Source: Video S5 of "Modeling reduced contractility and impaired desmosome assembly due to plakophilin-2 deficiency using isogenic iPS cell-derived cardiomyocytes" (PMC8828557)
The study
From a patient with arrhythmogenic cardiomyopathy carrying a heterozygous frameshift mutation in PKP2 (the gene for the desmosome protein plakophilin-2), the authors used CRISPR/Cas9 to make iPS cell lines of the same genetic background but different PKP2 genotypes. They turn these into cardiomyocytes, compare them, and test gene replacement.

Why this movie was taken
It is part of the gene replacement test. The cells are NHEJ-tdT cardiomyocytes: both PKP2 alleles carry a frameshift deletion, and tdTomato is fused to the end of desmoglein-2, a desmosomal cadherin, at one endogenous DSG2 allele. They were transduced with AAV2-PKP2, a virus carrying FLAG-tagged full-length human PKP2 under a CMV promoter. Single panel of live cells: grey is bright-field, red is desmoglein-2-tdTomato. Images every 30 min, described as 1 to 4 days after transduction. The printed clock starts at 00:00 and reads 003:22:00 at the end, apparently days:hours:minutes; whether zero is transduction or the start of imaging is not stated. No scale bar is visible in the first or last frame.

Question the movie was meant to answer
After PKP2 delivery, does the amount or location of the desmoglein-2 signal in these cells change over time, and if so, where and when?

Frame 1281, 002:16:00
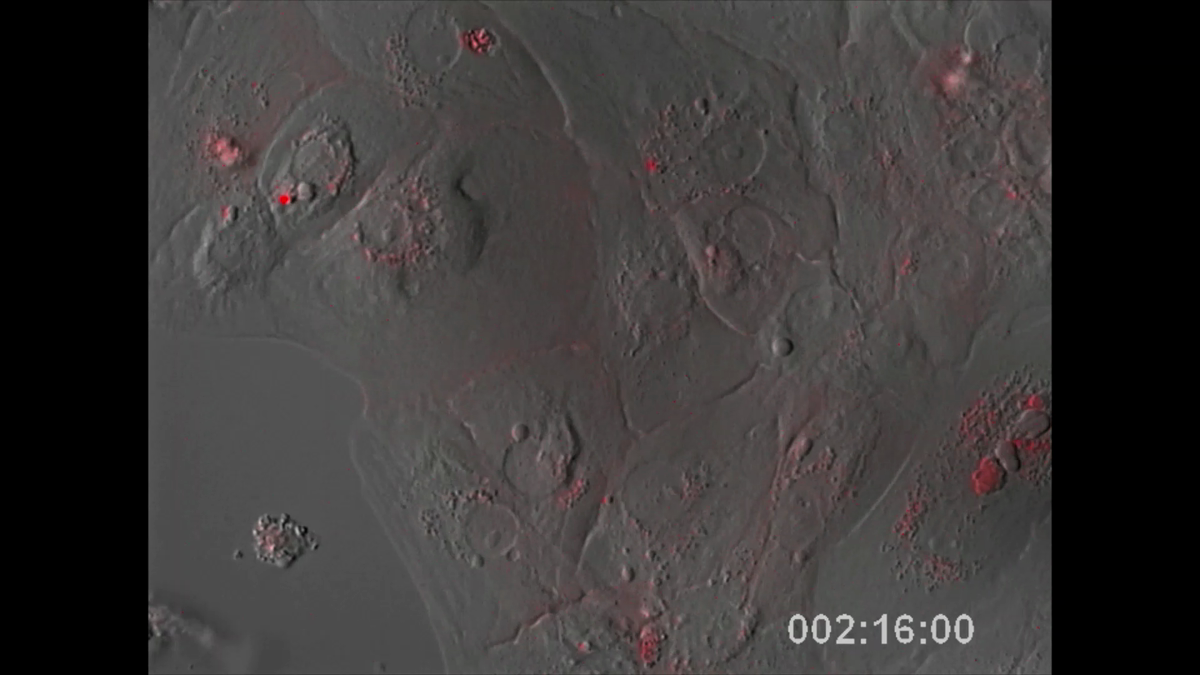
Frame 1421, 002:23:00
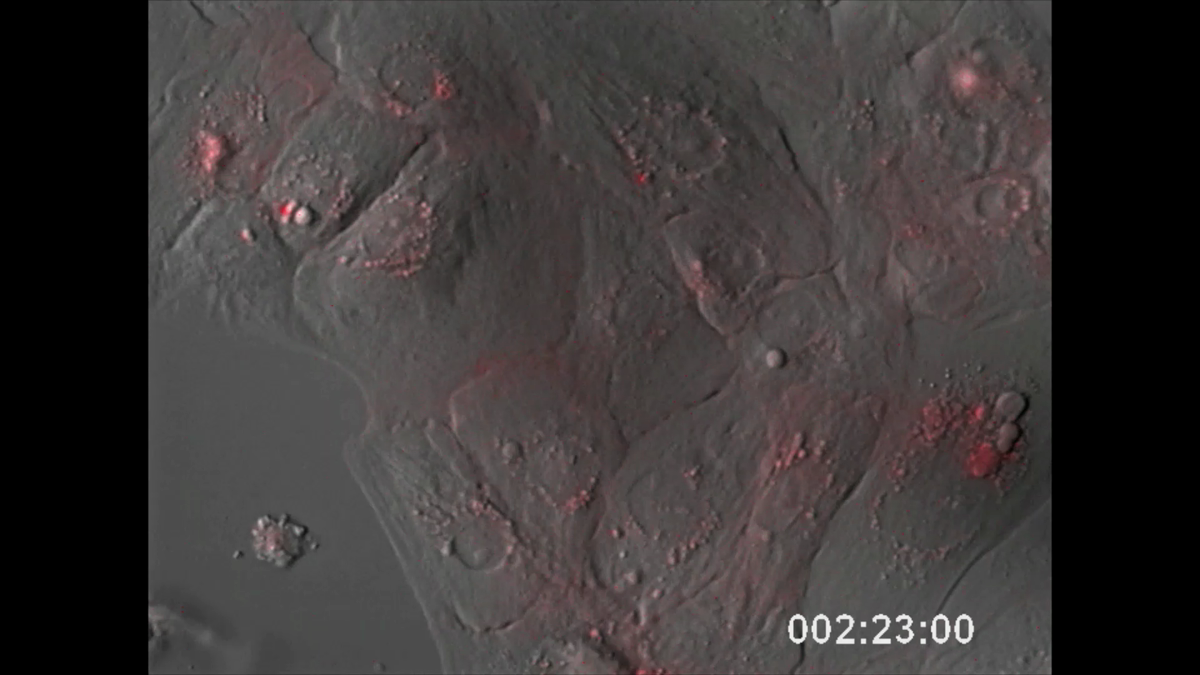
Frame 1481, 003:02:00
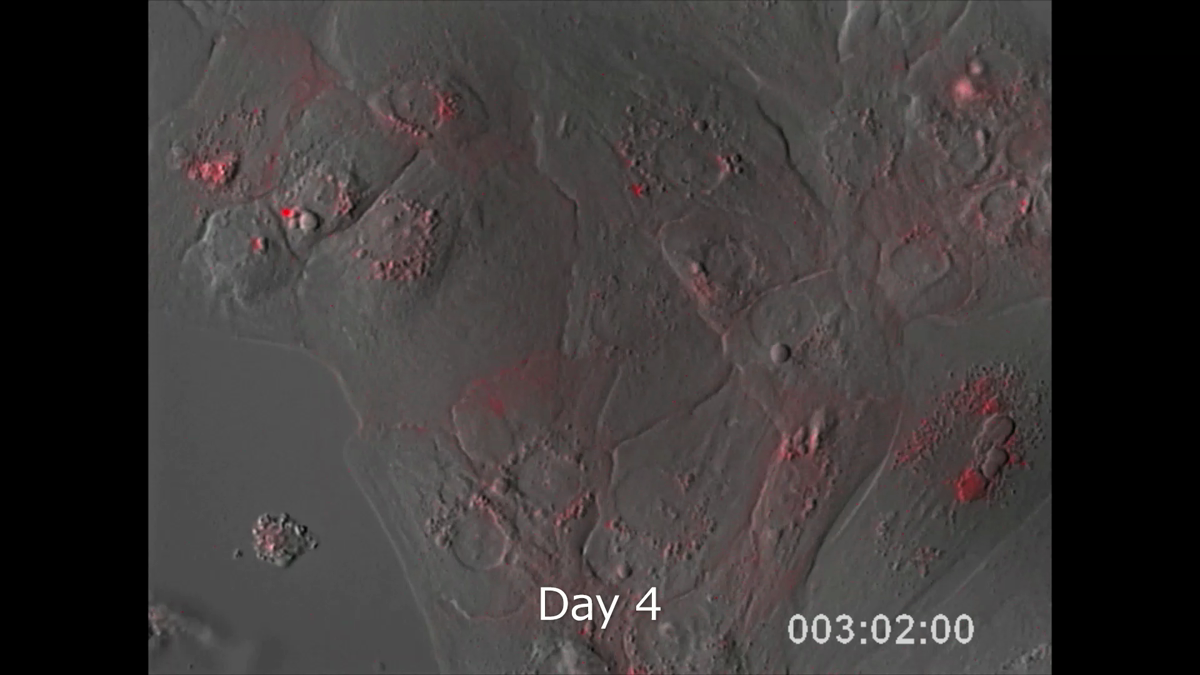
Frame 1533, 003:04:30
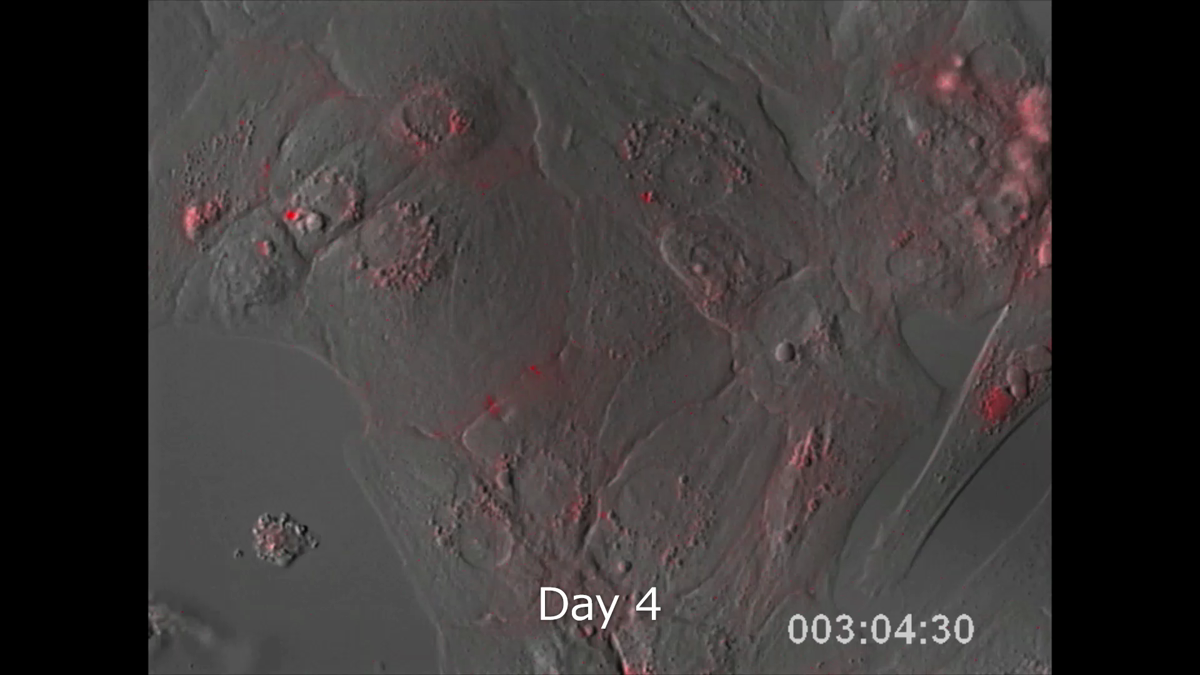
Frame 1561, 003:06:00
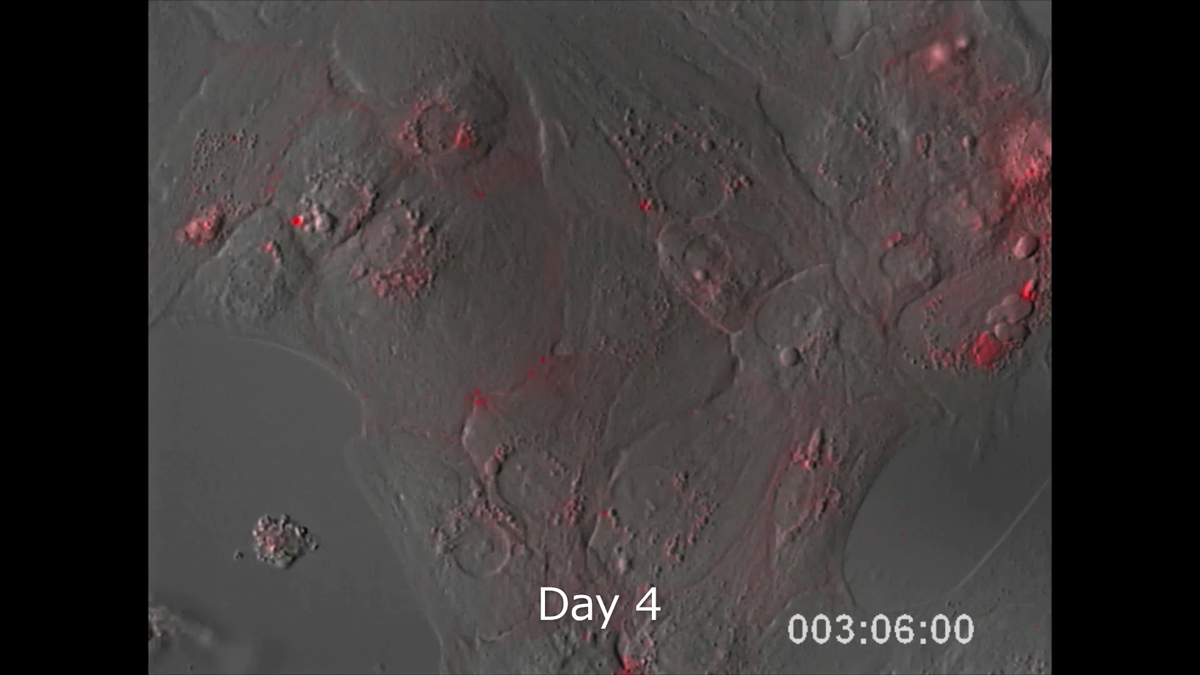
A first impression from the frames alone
One contact alternates between condensed foci and a fanned-out patch. Seen: the signal is a thin arc at 002:14:00-16:00, fades, returns, becomes a fan-shaped patch at 003:02:00, two foci at 003:04:30, a streaked patch at 003:10:00, an arc at 003:15:00, a focus with streaks at 003:19:30 and a sliding bar by 003:22:00. At 003:10:00 the patch appears as the bright-field ridge flattens. Inference: clusters may collect when the contact is steep or under tension and spread when it relaxes, so assembly would be reversible and geometry-dependent. Changing projected overlap is the main alternative. The cycles are irregular and few.

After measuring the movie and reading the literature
Junction spots build up; they don't alternate
At one contact between heart muscle cells given back a missing gene, bright spots of a junction protein build up over a faint sheet and stay, changing layout as the cells move, and do not repeatedly dissolve and re-form.

What could not be tested comes first: there is no z-stack, tension measurement, second marker or untreated fluorescent movie, so neither contact geometry nor dependence on PKP2 can be established as a cause. The finding concerns one contact in one movie.

The first reader described desmoglein-2 at this contact switching between condensed foci and a fanned-out patch. The shapes are there: an arc at 2:14-2:16, a patch by 3:00:30-3:02:30, two foci at 3:04:30, a spread array near 3:10, a line near 3:15 and a bar at the end.

The alternation is not, once foci are established. They are present at 36 of 36 time points from 3:04 on, leaving out one defocused frame. The foci losses at 2:23:00 and 3:12:30 coincide with blurring of stationary debris and dimming of an unrelated spot. Mean focal peak climbs from 52 to 114 while the patch stays or grows, and the two do not trade off (detrended rho -0.14). Before 3:03:30 weak foci do flicker in focus, which leaves some room for the reader's idea.

One rearrangement is in focus: spots spread sideways from 7.8 to 16-17 px between about 3:09 and 3:14, then re-align (9.4 px). Spread loosely follows a weaker bright-field edge (rho -0.45, shift-test p 0.03), but another measure gave -0.25, p 0.13, stepwise changes were not significant, many pairs were tested, and the edge measures depend partly on the foci. The fraction of signal in foci does not follow the edge (rho 0.12). Tilting of the contact or sliding of membrane could produce the same picture; this is inference.

I also tested whether a patch matures into foci generally, and it does not hold. At the upper-left contact the patch shrinks, but the foci appear lower on the edge and not where the patch was. The upper-centre contact grows a sheet with hardly any foci. At the main contact the order depends on threshold. That leaves 1 of 3 contacts.

The paper already states that desmosomes gradually assemble at the cell periphery, with Figure 6F showing this field, and Supplementary Figure S6 shows diffuse desmoglein-2 without PKP2 and junctional staining with it. Gradual Dsg2 assembly is known in epithelia (PMC10993919, PMC7010626) and diffuse-then-condensed cadherin in endothelium (PMC6119192). What remains is a single rearrangement of unknown cause, so interest is low.

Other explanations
1. Reversible geometry- or tension-dependent clustering (first reader). For: one spreading and re-alignment; spread versus edge contrast rho -0.45, circular-shift p 0.03; weak foci flicker before 3:03:30. Against: another edge measure gave -0.25, p 0.13, step changes -0.03; step changes of the better measure -0.27, p 0.08; fraction in foci versus edge rho 0.12, circular p 0.89; the early compactness score also did not track edge contrast by eye. Many pairs were tested without correction, and both edge measures depend partly on the foci. n = 1 excursion. About 12%.
2. Projection as sole cause: a tilted contact looks like a sheet, a steep one like a line. For: spread increases without loss of total signal. Against: does not explain sustained brightening. Untested without z. About 10%.
3. Focus as sole cause: explains 2 frames, not the in-focus patch at 3:02:00 (reference spot 144, debris 4.23). About 3%.
4. Different contacts passing through the same place: a left-hand cell edge enters after 3:16. About 5%.

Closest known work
Nearest: PMC8828557 (opened), same movie, gradual assembly reported. Left as new: only the coexistence of patch and persistent spots at one contact and one re-arrangement, not a new mechanism.
PMC10993919 (passages opened): Dsg2 puncta form over hours after calcium switch; nascent desmosomes move and enlarge behind a wound edge. Same: gradual maturation. Differs: epithelial cells.
PMC7010626 (passages opened): small Dsg2, Dsc2 and desmoplakin clusters form in live HaCaT colony edges before keratin recruitment. Differs: keratinocytes, minutes.
PMC9577410 (passages opened): partial myosin inhibition lowers turnover of desmoplakin and Dsg2, while clusters still assemble. Same: tests tension. Differs: no patch-to-focus switching.
PMC6119192 (passages opened): diffuse VE-cadherin in junction-based lamellipodia precedes a new junction, about every 6 min. Differs: endothelial, classical cadherin, faster.
PMC5738342 (listing only): intermittent junctional lamellipodia form new VE-cadherin sites.

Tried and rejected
Patch matures into foci as a general rule: weakened by a check (1 of 3 contacts; order threshold-dependent; upper-left foci form beside, not in, the earlier patch) and withdrawn. My earlier upper-left box was too small; the wider box keeps the patch loss but includes a bright particle early on, so its early focal values are not used. Automatic tracker jumped between 3:09:30 and 3:10:00, replaced by a fixed box. Whole-field sharpness was raised by the 'Day 4' caption; replaced by debris and an unrelated bright spot. Brightest-focus tracking has steps up to about 20 px and may swap spots: persistence is claimed for the set, not a single spot. First edge measure was a line fitted through the foci (circular); the least-cost path is still not independent. Synthetic blur cuts foci peak 72 to 48 at sigma 1.5, so defocus can mimic loss. Upper-centre granules were excluded in a check.

